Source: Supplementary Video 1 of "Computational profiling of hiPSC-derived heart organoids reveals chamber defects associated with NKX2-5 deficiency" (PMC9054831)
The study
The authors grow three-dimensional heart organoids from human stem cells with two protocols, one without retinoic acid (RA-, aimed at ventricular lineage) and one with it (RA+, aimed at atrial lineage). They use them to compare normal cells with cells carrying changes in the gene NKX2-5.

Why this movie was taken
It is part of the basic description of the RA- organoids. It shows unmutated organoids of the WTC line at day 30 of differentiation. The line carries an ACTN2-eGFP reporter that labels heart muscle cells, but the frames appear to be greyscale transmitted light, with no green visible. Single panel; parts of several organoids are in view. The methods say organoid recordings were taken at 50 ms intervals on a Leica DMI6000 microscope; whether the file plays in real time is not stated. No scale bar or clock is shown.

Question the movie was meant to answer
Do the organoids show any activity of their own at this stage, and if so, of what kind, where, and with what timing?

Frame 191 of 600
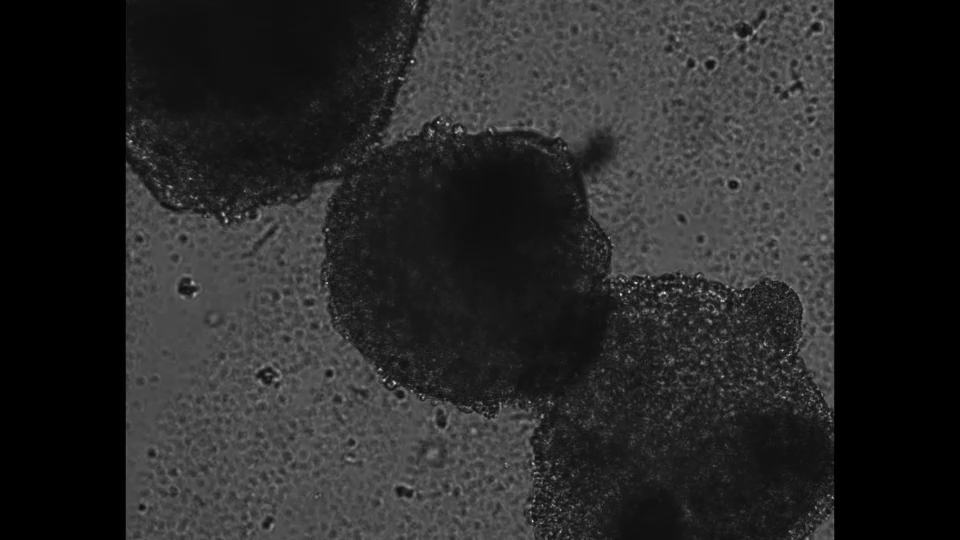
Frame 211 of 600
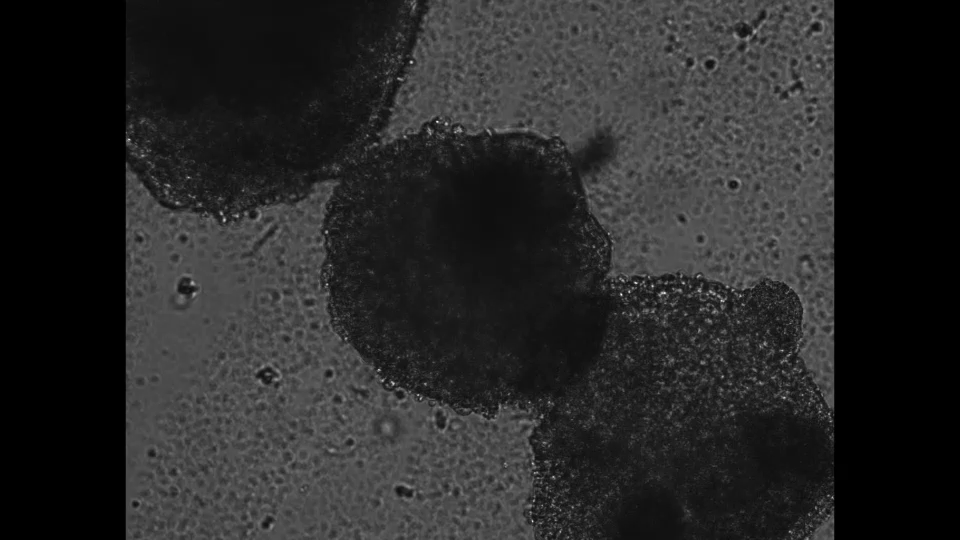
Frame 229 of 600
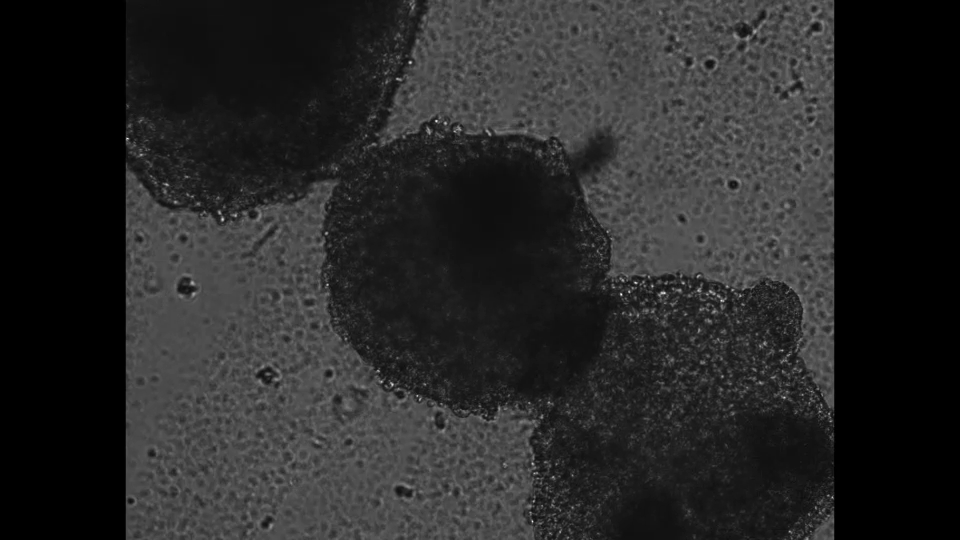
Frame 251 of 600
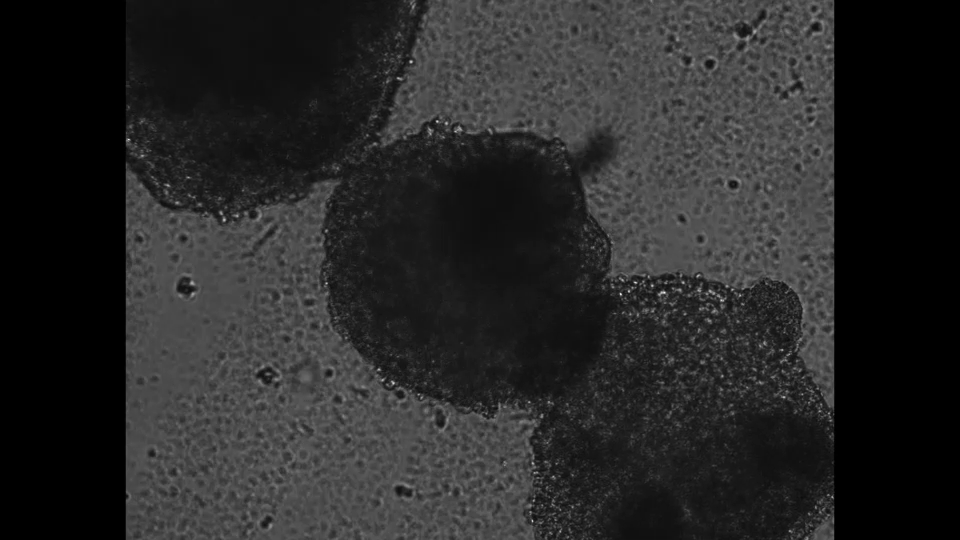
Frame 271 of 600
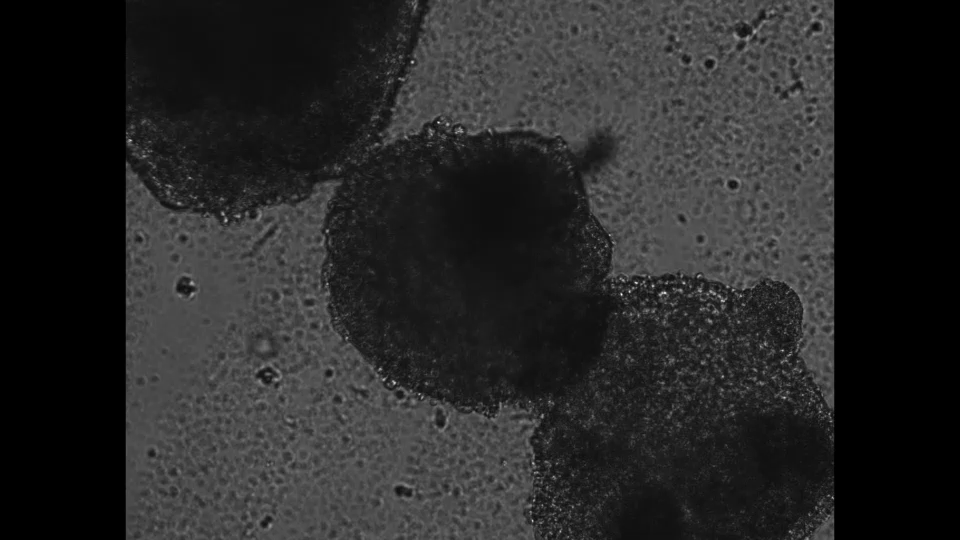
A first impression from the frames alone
The slower neighbour's twitches settle to nearly the same phase of every second central beat, possibly an approach to 2:1 mechanical locking. The summary calls the two rhythms unlocked, but the noted times leave this open. Neighbour peaks near frames 79, 184, 295, 412 and 535 fall about 9, 57, 45, 42 and 45 frames after the preceding central onsets (70, 127, 250, 370, 490). The last three share a phase of about 0.70 to 0.75, in alternate central cycles (5, 7, 9), and none is noted in cycles 4, 6, 8 or 10. The last two gaps, 117 and 123 frames, bracket two central periods (120). A pacemaker pulled at every central beat could be drawn toward a 2:1 ratio by stretch-sensitive channels or weak electrical contact. The rival reading is steady slowing (105, 111, 117, 123) that happens to pass through 120. Five twitches cannot decide. The timings are measured; the locking is inference.

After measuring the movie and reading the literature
Muscle patch keeps its own slowing beat
In one movie of heart organoids, a small patch of one organoid twitched five times at lengthening intervals while its neighbour beat ten times, and the apparent locking to every second beat is not needed to explain the timing, though five twitches cannot exclude it.

What cannot be tested comes first: the pair was never separated, the central organoid never stopped, and there is no voltage or calcium signal. One patch in one movie gives five twitches and four gaps. Cause is inference throughout.

Two motions are present in the upper neighbour. With all ten central beats it shifts 5-6 pixels at its lower rim, at the same moment as the central organoid. Over 96 blocks this is mostly shift and rotation, with an area change of 0.1%. That looks like dragging, but the rim moves further than the central organoid's left edge, an affine fit is poor in the lower-left blocks (25%), and the dark interior is unseen. An active contribution is possible.

On top of this, a lower-left patch twitches by itself, five times, at equal amplitude. One of the five falls inside a central beat and is still full size, so that beat did not silence it.

Fig. 1b offers a reason. It shows by eye this same field with the muscle reporter: a bright central organoid and a mostly dark neighbour with a dim patch overlapping the twitching area. A small muscle island, partly insulated from the central muscle, is the likely reading.

Is it locked to every second central beat? The reader's timings are right: gaps of 105.9, 110.0, 117.9 and 123.0 frames, last three phases 0.63, 0.61 and 0.66. But the gaps lengthen at every step and run through twice the central period, about 120. A slowing rhythm crossing that ratio must pause in phase and then turn back, and the last phase does. Steady slowing leaves at most 1.24 frames of error and a simple pull model 2.3. Both are below the 3-frame sampling, and the final overshoot, 3.4 frames, is close to central jitter, so the fits favour slowing without deciding. Three successive phases cluster this tightly in 6-11% of free-running simulations; the particular last three in 4.3%. Locking is not needed; a weak pull is not excluded.

None of the five other movies shows an approach to 2:1, and at least two show separate rhythms in one field, including adjoining organoids in Video 6. None matches this genotype, age and protocol.

The passages read in the source paper do not mention the second rhythm. Independent beating of human cardiac spheroid pairs, and synchrony under compression, are published (PMC8313529). Mechanical pacing of heart cells reportedly takes about 15 minutes (PMC5797104). The time scale is unresolved: 50 ms pictures give about 60 beats per minute, against roughly 6-13 plotted.

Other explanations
1. True approach to 2:1 locking by stretch or weak electrical contact. For: last three of 5 phases within 0.052 of a cycle; chance 4.3% for the last three, 11.3% for any three in a row, 5.9% with mean gaps drawn from 90-135; the triplet was picked after the fact. Against: gaps still lengthening at the end; phase turning back; one full-size twitch near phase 0.05. About 10%.

2. Weak modulation without locking, with or without slowing. Fits everything measured; four gaps cannot separate it from pure slowing. About 18%.

3. Neighbour contracts at every central beat through an electrical link, with the patch a separate focus. For: motion simultaneous with the centre and larger than the central left edge. Against: mostly shift and rotation over 96 blocks; little eGFP in view. About 6% as the main account; the unseen dark interior leaves it open.

4. Delayed response to the central beat. Lags of 2.7, 53.7, 39.0, 36.9, 39.1: three of five agree, two do not. About 1%.

5. Video artefact. Refreshes every 30 frames and tripled pictures are real, but 0 of 5 twitches peaks on a refresh and the pattern repeats. Below 1%.

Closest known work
PMC8313529 (opened), nearest: pairs of human iPSC cardiac spheroids beat independently (0.86 and 1.54 Hz) uncompressed, then synchronise when mechanically coupled through a plate. Same: human cardiac aggregates, independent rhythms, mechanical coupling. Left as new here: one example of a slow local patch on an aggregate that moves 1:1 with its neighbour, without shown locking.

PMC5797104 (opened): theory of mechanically driven heart cells, spontaneous, bursting and entrained; cites pacing that took about 15 minutes. Differs: single cells on gel, 1:1 pacing.

PMC12900431 (abstract only): phase resetting and entrainment zones in human iPSC heart-cell spheroids under optogenetic stimulation.

PMC12666964 (abstract only): clinical parasystole, a shielded ectopic pacemaker; an analogy only.

PMC517946 (abstract only): two independently beating rat myocytes joined through a microchannel.

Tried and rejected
Dense optical flow: too noisy in dark, compressed regions. First block-tracking script: returned nothing; rewritten, after a failed read. Control window 345-351 against 336-342: caught relaxation after a beat, so not a valid blank; likewise the blank windows in a check show norms of 0.17-0.53 px against 0.89-1.11 for twitches, from relaxation and drift with a different pattern. Low-rank separation in other movies mixed sources; clustering misses or doubles some peaks. Reverse effect of twitch on centre: cycle 2, with the coincident twitch, is the shortest (54.8), but 4 of 4 other twitch cycles are within about 1.5 SD of the mean. My earlier argument that slowing beats the pull model because its residuals are below the sampling step is withdrawn: both models are below it.

